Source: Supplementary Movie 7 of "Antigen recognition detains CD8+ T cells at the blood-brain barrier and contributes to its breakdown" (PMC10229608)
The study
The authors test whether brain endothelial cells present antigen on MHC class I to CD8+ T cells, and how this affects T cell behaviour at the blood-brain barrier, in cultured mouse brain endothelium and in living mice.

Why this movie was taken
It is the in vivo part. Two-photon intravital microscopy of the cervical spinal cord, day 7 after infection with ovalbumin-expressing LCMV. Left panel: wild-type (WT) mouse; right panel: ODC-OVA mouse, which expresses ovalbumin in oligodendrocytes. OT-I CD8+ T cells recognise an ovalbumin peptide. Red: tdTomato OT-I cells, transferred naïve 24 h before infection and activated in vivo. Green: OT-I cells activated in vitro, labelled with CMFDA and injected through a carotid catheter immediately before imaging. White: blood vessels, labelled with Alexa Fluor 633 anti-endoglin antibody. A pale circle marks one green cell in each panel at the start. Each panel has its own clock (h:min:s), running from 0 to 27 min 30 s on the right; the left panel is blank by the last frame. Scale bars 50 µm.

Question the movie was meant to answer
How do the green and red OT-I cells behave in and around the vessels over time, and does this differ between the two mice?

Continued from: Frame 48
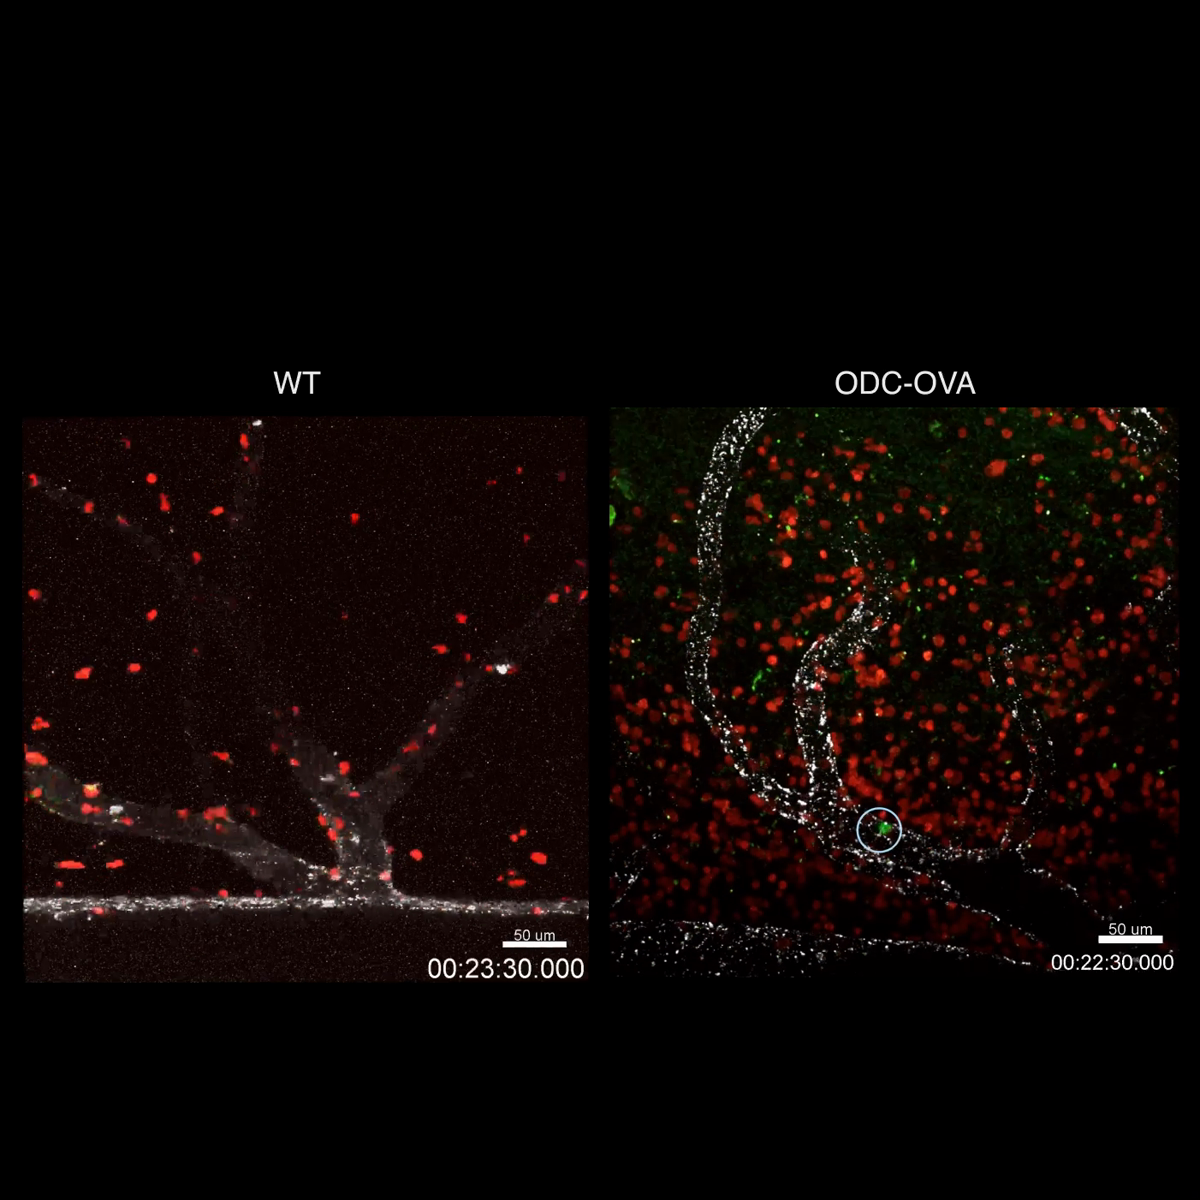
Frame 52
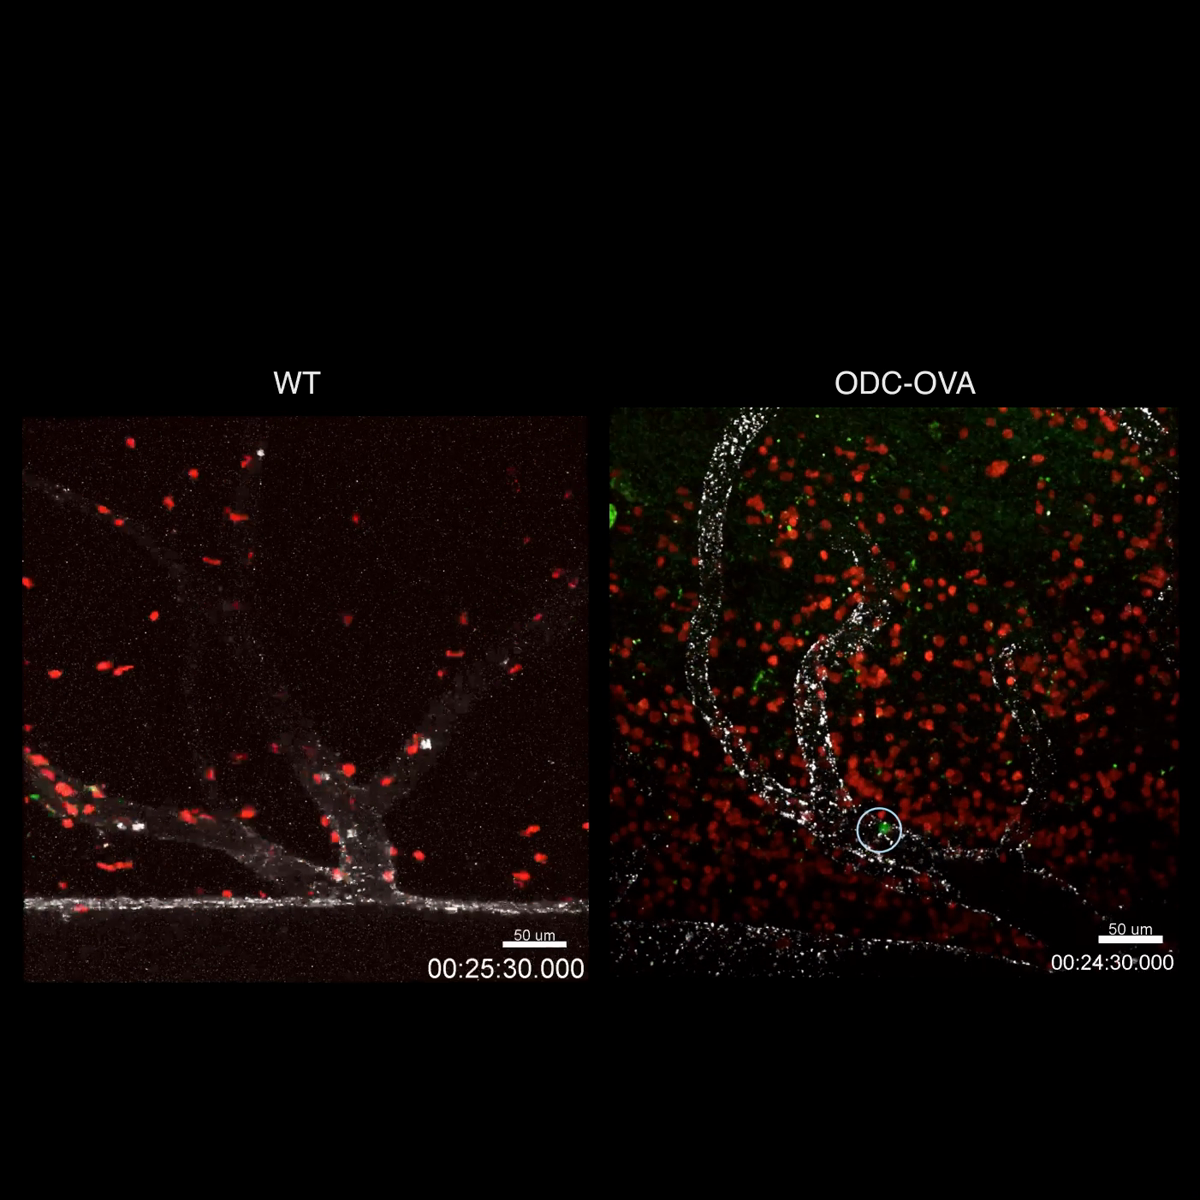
The WT venule loosens its mid-venule cluster again, and one tdTomato cell moves clear of the vessel. It stretches outward at 24 min, then travels about 25 µm by 25 min 30 s to lie outside the endoglin-labelled outline. Entry into the cord would look like this, but it may already have been perivascular or be following a faint side vessel, and no wall passage is visible. Farther upstream, tdTomato cells crowd the wall.

In the tissue, one pair narrows its gap from roughly 40 to 17 µm, while another meets end to end, so active migration brings cells together there.

An endoglin-bright body seen in the side branch at 23 min 30 s is replaced 30 s later by one about 80 µm nearer the junction, which then stays put. Detachment and recapture could explain that, as could two different leukocytes.

Upstream CMFDA signal remains small and intermittent, leaving its source uncertain.

In ODC-OVA, the CMFDA cell holds its junction through 24 min 30 s amid largely stationary tdTomato cells.

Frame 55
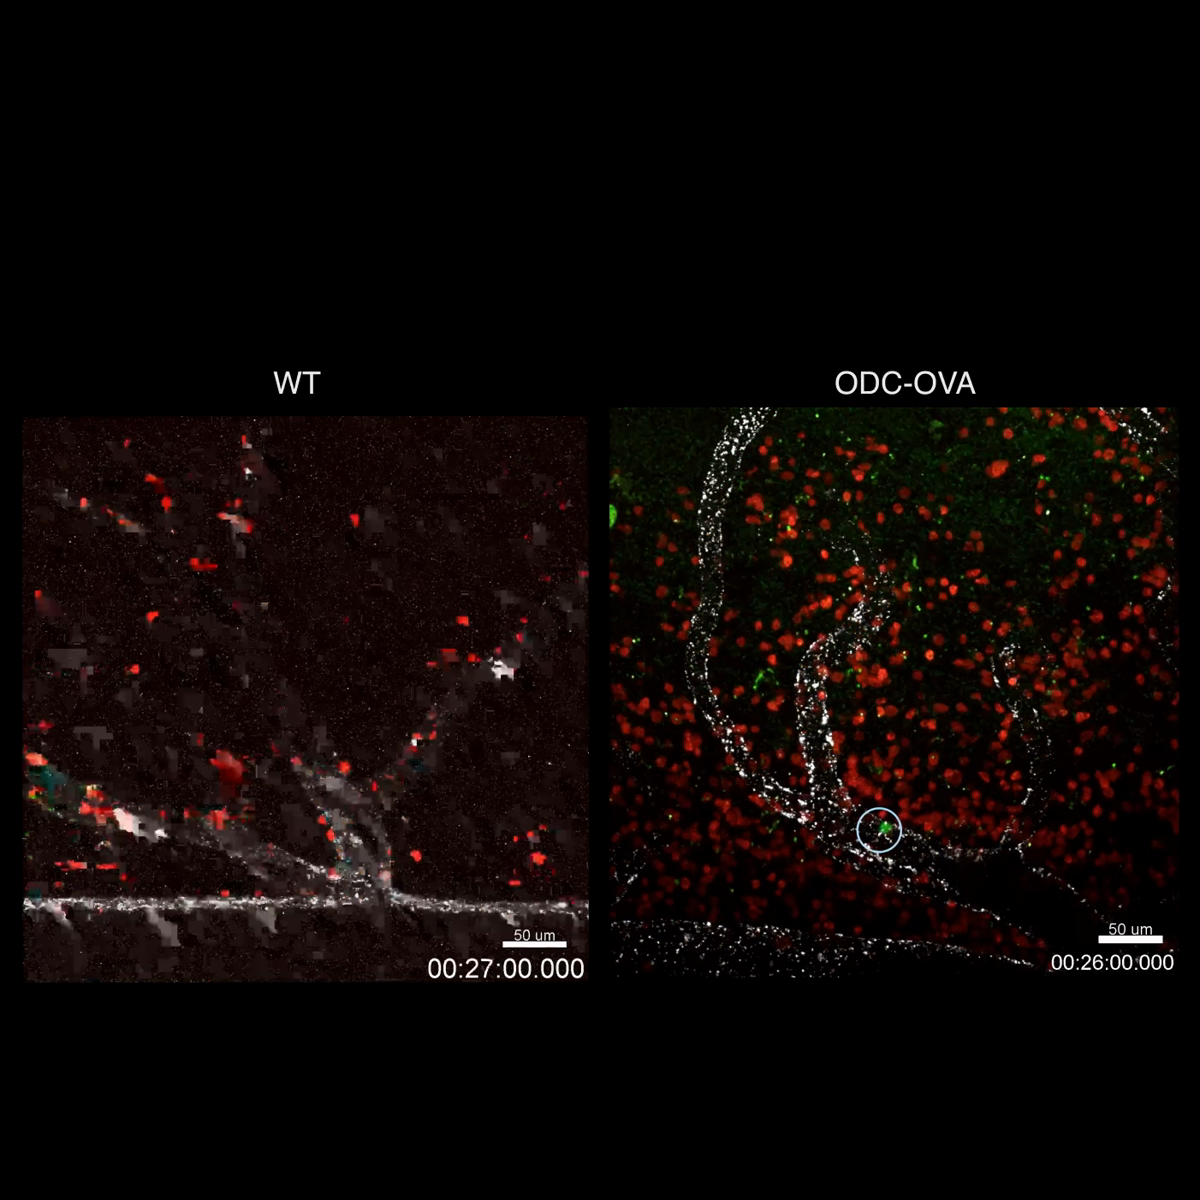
The WT venule still lets OT-I cells crawl on and separate. The tdTomato cell that moved clear of the vessel travels about 20 µm farther by 26 min 30 s, running close to a faint side vessel. That favours travel along or beside this branch over free migration into the cord, although perivascular movement remains possible. The upstream crowd thins into separate cells, and a mid-venule cell backs about 12 µm upstream while its neighbour stays put. In the tissue, the tdTomato pair that had met draws slightly apart, so that contact was brief.

Two endoglin-bright patches in the venule become one, which advances roughly 14 µm by 26 min 30 s, again like a crawling leukocyte. The WT image at 27 min is too corrupted by compression to read, so its smears are not evidence of vessel leakage.

In ODC-OVA, the CMFDA cell holds its junction through 26 min amid largely stationary tdTomato cells, without visible crossing.

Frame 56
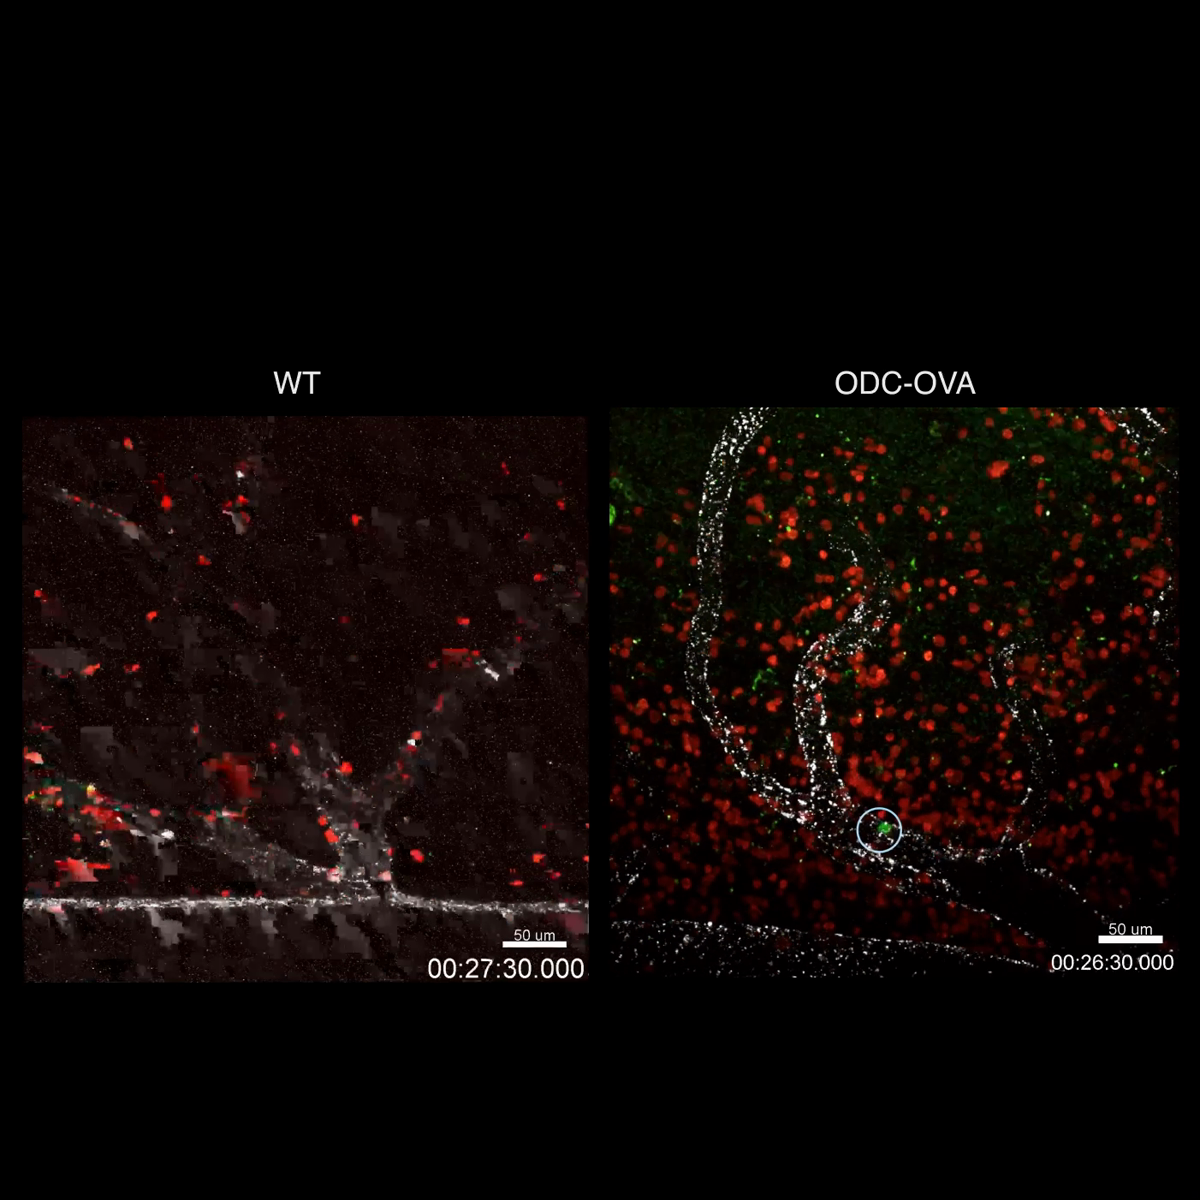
The WT endothelium does hold some tdTomato cells for long periods. Two on the branch wall near the junction, and one just across the branch, keep their places over these 30 s, as they have for at least the last 18 min while neighbours crawled past. That is lasting arrest rather than a crawling pause, in a mouse without oligodendrocyte ovalbumin. Strong local integrin binding, virus-derived ovalbumin peptide or a perivascular position could each explain it, so stable arrest alone does not report oligodendrocyte antigen. The endoglin-bright body may creep about 4 µm toward the junction, in keeping with its earlier slow advance. Upstream, compression still smears the WT image, so neither crowding nor the scattered CMFDA signal can be judged there, and the lost CMFDA cell is not recognisable.

In ODC-OVA, the CMFDA cell holds its junction through 26 min 30 s with little change in shape, amid largely stationary tdTomato cells. Its shape has changed repeatedly without displacement, so it probably remodels its cytoskeleton while staying adherent. The WT cell crawled and was lost by about 16 min 30 s, whereas this one never visibly leaves. That fits antigen-driven arrest, but one CMFDA cell per mouse cannot show that endothelium presents the peptide.

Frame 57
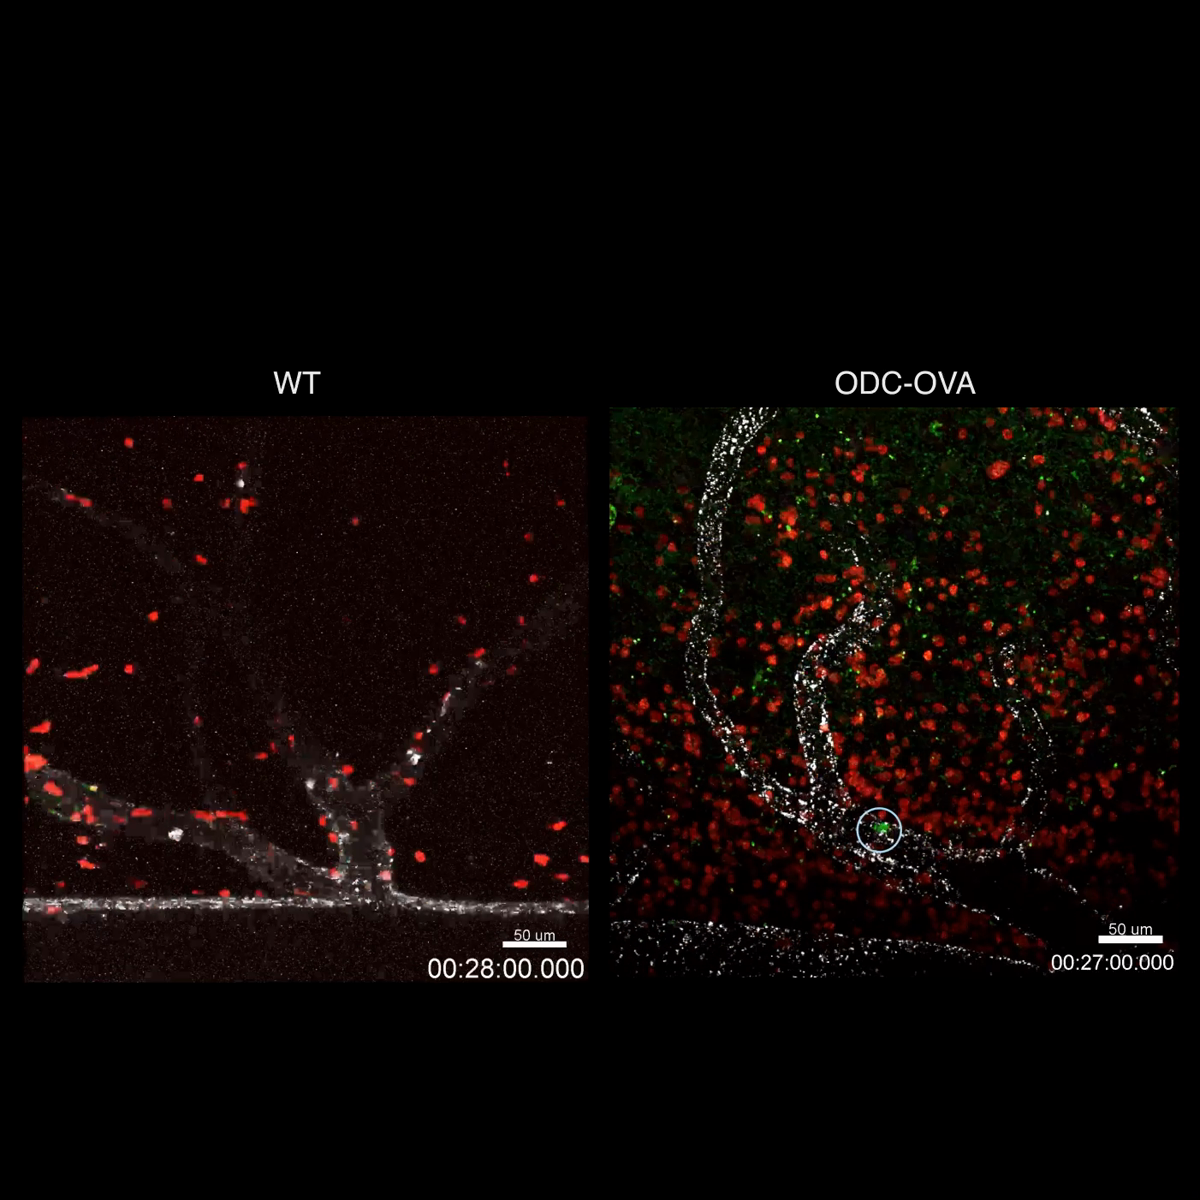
The WT venule still keeps tdTomato cells attached, some mobile and some fixed, and the image is readable again. Its outline is intact, and the broad smear seen just beyond it at 27:30 is gone, confirming a compression artefact rather than leakage. Mid-venule, elongated tdTomato cells lie end to end along one wall, a shape that fits crawling. The cell beside the faint side vessel shifts about 6–7 µm farther from the venule along it, supporting travel with that branch. The long-held cells on the branch wall still keep their places, so arrest and movement coexist. The endoglin-bright body advances another 10 µm or so, matching a slowly crawling leukocyte. The faint upstream CMFDA signal is still diffuse, apart from a small spot that stays put, and no lost cell is recognisable.

In ODC-OVA, the CMFDA cell becomes more irregular but holds its junction through 27 min, amid largely stationary tissue tdTomato cells. The tdTomato cell that had lingered on the larger vessel upstream leaves its place, and one appears about 24 µm farther along the same wall; a rapid step or detachment and recapture would fit, as would a second cell. The CMFDA cell is still remodelling without moving off, consistent with antigen-driven arrest, with no crossing visible.

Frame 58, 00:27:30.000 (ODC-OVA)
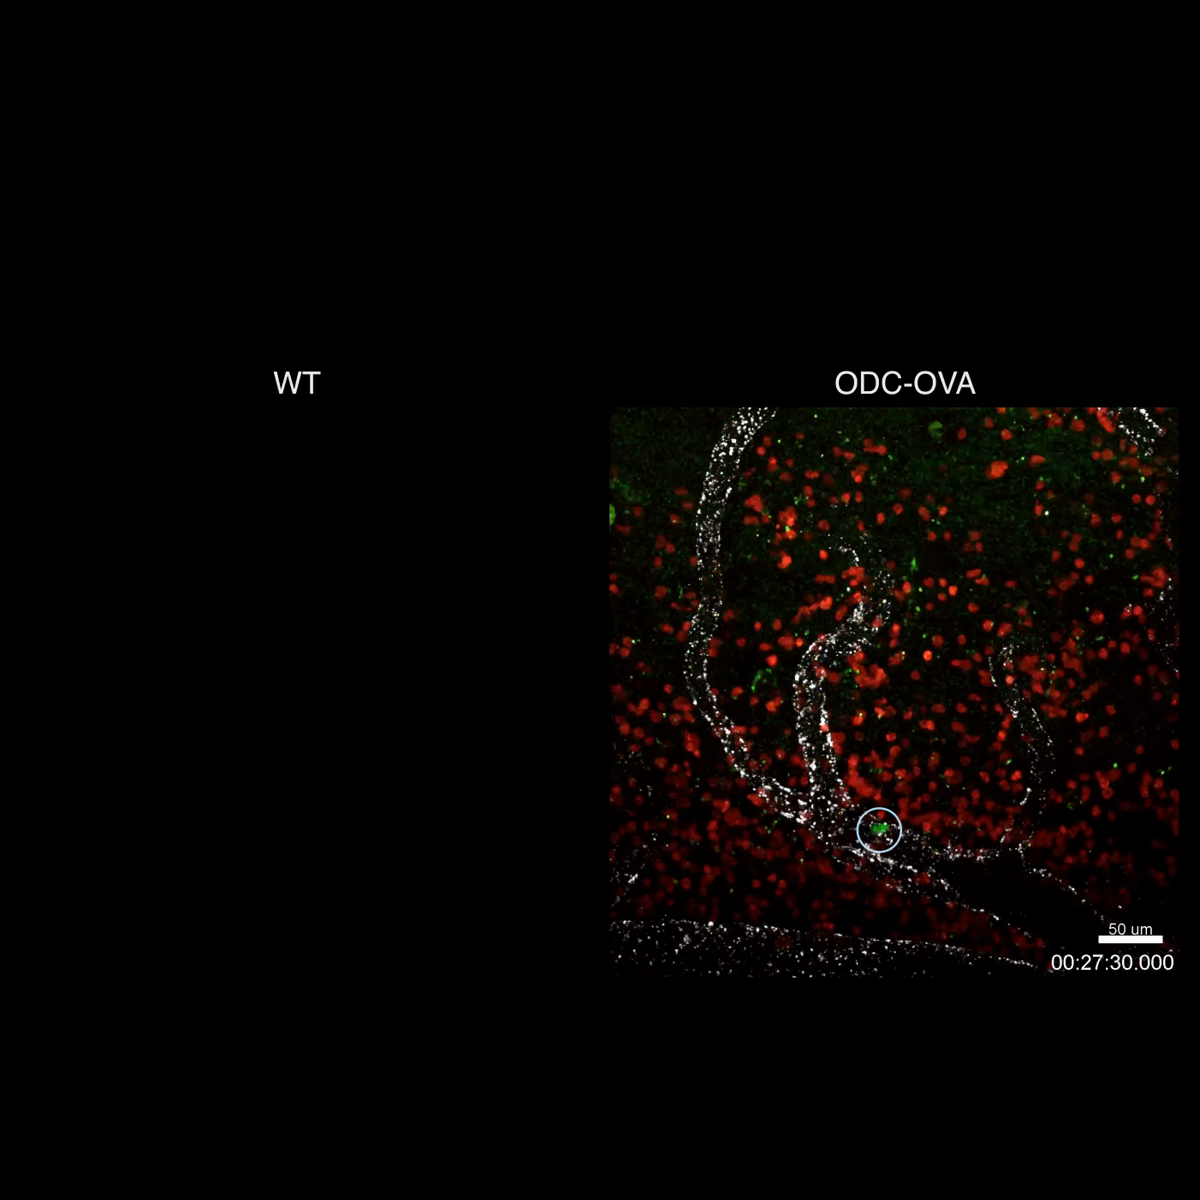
In ODC-OVA, the endothelium still holds its CMFDA cell at the vessel junction at 27 min 30 s, so this cell stayed arrested throughout the recording, with shape changes but no visible crawling, detachment or crossing. The tissue tdTomato cells also keep largely the same arrangement. The WT panel has ended, so its blankness says nothing about those cells; its CMFDA cell crawled in steps and was lost from view by about 16 min 30 s.

I earlier treated tdTomato arrest as part of the same contrast, but most of those ODC-OVA cells lie outside the labelled vessels, where oligodendrocytes, microglia or other tissue cells could present the peptide. Along the vessels themselves, several tdTomato cells crawled at speeds like those in WT, and in WT a few held one spot on the wall, so arrest and crawling occurred in both mice. The CMFDA cell bears more directly on endothelium. Its hold fits T-cell-receptor recognition of ovalbumin peptide on endothelial MHC class I reinforcing integrin adhesion; in cerebral malaria, blocking that peptide complex made OT-I cells on brain vessels move faster [PMC5131904]. Here, greater inflammation, raised ICAM-1 or VCAM-1 and chance choice of one cell remain alternatives. Separating them would need more tracked cells and endothelium lacking MHC class I.

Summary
Spinal cord vessel endothelium captures activated OT-I cells from blood, lets them crawl, and either releases, passes or holds them. Integrins binding ICAM-1 and VCAM-1 usually set this adhesion; antigen recognition can add a stop signal.

In WT, the endothelium held most cells reversibly. The CMFDA cell crawled in pauses and steps, roughly 90 µm along a venule by 15 min (about 6 µm/min), and was lost by about 16 min 30 s. Its fate was not visible. Many tdTomato cells crawled both ways, overtook it, and formed clusters that dispersed, as at 15 and 23 min 30 s. A few on the branch wall near the junction stayed put for 18 min or more. Some of the sparse tdTomato cells outside the venules also moved.

In ODC-OVA, the CMFDA cell kept its vessel junction from 0 to 27 min 30 s, changing shape without visibly crawling, detaching or crossing, even while tdTomato signal passed over it at about 9:30–11 min. Hundreds of tdTomato cells, mostly outside the labelled vessels, stayed in place. Along two vessels, though, tdTomato cells crawled about 70–120 µm, at roughly 6–11 µm/min and up to 15 µm/min. Antigen-driven arrest fits the CMFDA and tissue cells, but the presenting cell is not shown.

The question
The two mice differed, but not absolutely. In WT, the CMFDA cell crawled along the venule wall (0, 8 and 15 min) and was lost by about 16 min 30 s, while many tdTomato cells kept moving along vessels and in tissue. In ODC-OVA, the CMFDA cell stayed at one site (0, 7:30, 14:30, 22:30 and 27:30). After 10 min, nearly nine in ten ODC-OVA tdTomato positions still had a cell within 5 µm, against about a quarter to a third in WT; denser packing inflates the ODC-OVA value somewhat.

That tdTomato contrast mostly reflects tissue cells, since crawling occurred along ODC-OVA vessels and long arrest on WT ones. The movie answers the question only partly: one CMFDA cell was marked per mouse, and no crossing was resolved. It does not show that endothelial MHC class I caused the arrest; inflammation, adhesion molecules and crowding remain alternatives.

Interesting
First, an endoglin-bright body entered the WT venule at about 13 min and advanced some 130 µm by 28 min, near 9 µm/min. It could be a crawling monocyte or macrophage binding the antibody; macrophages switch on endoglin as they differentiate from monocytes [PMC4806930]. I am confident it moves, unsure of identity. An isotype-control antibody, Fc-receptor blockade and a myeloid reporter would test this.

Second, in both mice cells on one vessel wall differed in behaviour: WT cells overtook, reversed or held one spot, and ODC-OVA tdTomato cells crawled toward the junction where the CMFDA cell stayed. I am confident of this, less sure that every crawler was inside the lumen. Their speeds fit the 8–15 µm/min reported for T cells crawling in cervical cord venules [PMC5387098]. Differences in integrin activity, activation history or local peptide could explain it; flow measurement, many tracks and swapped dyes between in vitro- and in vivo-activated cells would test this.

Third, many WT tdTomato cells line venules, whereas most in ODC-OVA lie outside vessels, where there are also four to five times as many cells in an equal field. Antigen could promote entry, tissue retention or local expansion. The distribution is fairly clear, though depth may mislead; its cause is a guess. Three-dimensional imaging with a lumen dye, proliferation labelling and endothelial MHC class I deletion could separate these.

